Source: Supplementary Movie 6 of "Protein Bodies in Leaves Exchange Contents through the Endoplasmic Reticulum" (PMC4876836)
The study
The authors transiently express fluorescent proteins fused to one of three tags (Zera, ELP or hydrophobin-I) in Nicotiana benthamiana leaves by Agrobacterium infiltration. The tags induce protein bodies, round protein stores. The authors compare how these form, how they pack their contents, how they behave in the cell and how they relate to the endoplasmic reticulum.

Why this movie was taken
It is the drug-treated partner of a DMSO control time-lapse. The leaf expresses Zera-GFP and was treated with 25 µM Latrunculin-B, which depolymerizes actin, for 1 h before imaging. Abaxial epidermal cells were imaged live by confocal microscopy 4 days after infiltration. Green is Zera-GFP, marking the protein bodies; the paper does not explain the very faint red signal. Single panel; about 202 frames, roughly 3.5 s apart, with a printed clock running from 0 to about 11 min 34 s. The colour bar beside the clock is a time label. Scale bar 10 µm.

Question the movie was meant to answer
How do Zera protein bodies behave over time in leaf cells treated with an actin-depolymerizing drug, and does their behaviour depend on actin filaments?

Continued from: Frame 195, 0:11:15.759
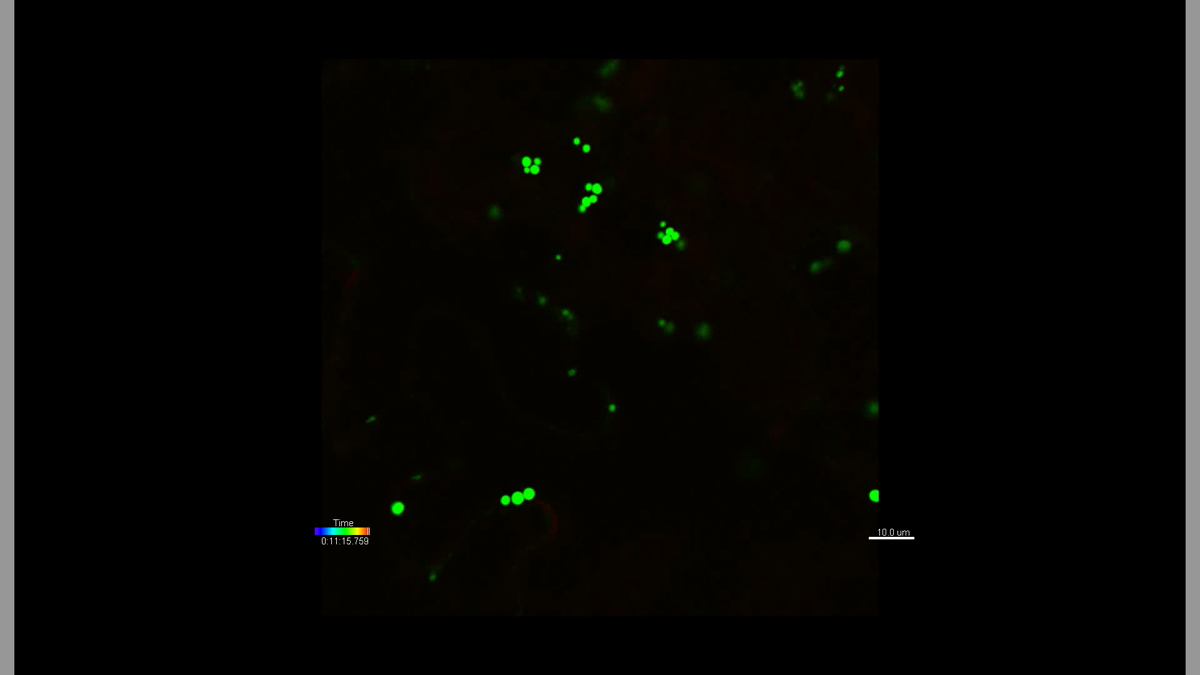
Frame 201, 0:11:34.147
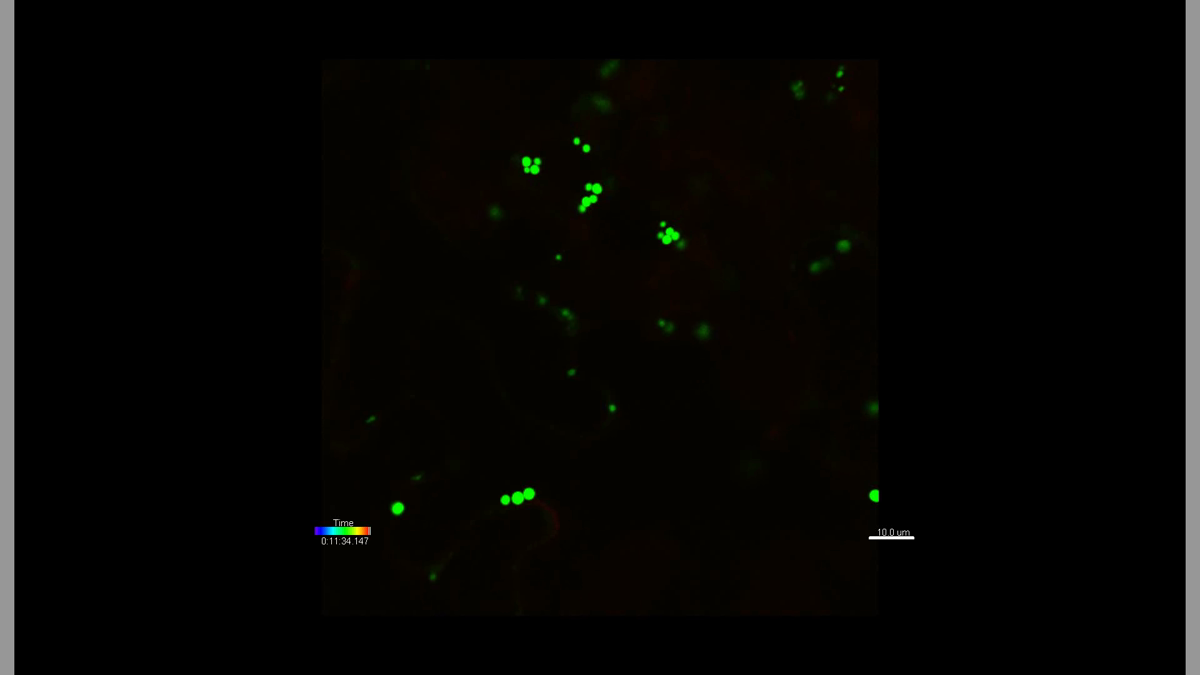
The Zera bodies did not visibly move in these last 18 s. Through steps of about 2 to 5 s none hops, fuses or separates, and the elongated structures keep their tilt. The recording therefore ends in the same arrested state in which it began, with no recovery of transport.

Over the whole 11.5 min, a micrometre-sized body free in fluid a hundred times as viscous as water should have wandered roughly 3 µm by thermal motion alone. Even the smallest bodies remain within about 0.2 µm of where they started, so two conditions probably act together: the cells lack usable actin tracks for myosin-driven transport, and the ER or the squeezed cortical cytoplasm holds the bodies passively.

Bodies in the DMSO partner do travel, some by many micrometres, so the pair supports actin-dependent movement. This movie cannot itself show actin loss or exclude a drop in cell energy, and the near-background ER signal leaves fine remodelling untested.

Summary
Leaf epidermal cells make Zera-GFP on the ER. In other work, Zera chains cross-link in the ER lumen and pack into protein bodies [PMC4097401], and myosins pulling along actin drive the streaming that can carry such bodies. Here the bodies, about 1 to 3 µm across, were already formed at 0:00, some alone and some in touching groups. From 0:00 to 11:34 none travelled, fused, separated, appeared or disappeared. Positions held to about 0.2 µm, and no recovery followed. The arrest was therefore probably complete during the hour of Latrunculin-B before imaging. Bodies free in fluid cytoplasm should also wander thermally, so these are probably held by ER or by thin cytoplasm squeezed between vacuole and wall. The one lasting change was gradual: about half the bodies faded or brightened by more than a fifth, some halving and some doubling, most simply through a slow shift of focus. The bodies stayed round and compact throughout.

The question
After Latrunculin-B, Zera bodies stay essentially immobile for 11.5 min. The movie answers this first part clearly. In the DMSO partner, bodies do travel: about three in ten of those tracked shift more than 1 µm within a minute, and some cover many micrometres, though mostly well below a micrometre per second. Essentially none does so here. Actin-dependent transport is therefore the best explanation. It rests on one movie per treatment, actin is not labelled, and a drop in cell energy could also stop movement. An actin marker, drug washout, more cells and a check of energy would strengthen it. Near-background ER signal leaves open whether the ER itself still moves.

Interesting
First, even the smallest bodies barely wander, suggesting tethering to ER or confinement as well as loss of transport. In other work, small ER oscillations persist after Latrunculin-B but need rapid imaging to see [PMC7094074], so movement too small or brief for these frames remains possible. I am moderately confident, since cytoplasmic viscosity is unknown. Fast tracking, optical tweezers and an ER-membrane marker could test it.

Second, touching bodies remain separate throughout. Their membranes or cross-linked cores may prevent merging, though 11 min is short. I am sure of the observation but not the cause. Electron microscopy, longer imaging and photobleaching of one body in a group would show whether they are joined or exchange protein.

Third, in the central cluster one outer member loses over 40% of its signal while one opposite more than doubles. Alone this could mean slow tilting, but isolated bodies across the field fade or brighten along the same time course, and bleaching cannot brighten them. A slow focus shift, with bodies at different depths, is therefore more likely than a turning cluster. I am fairly confident; z-stacks with a fixed wall marker would settle it.

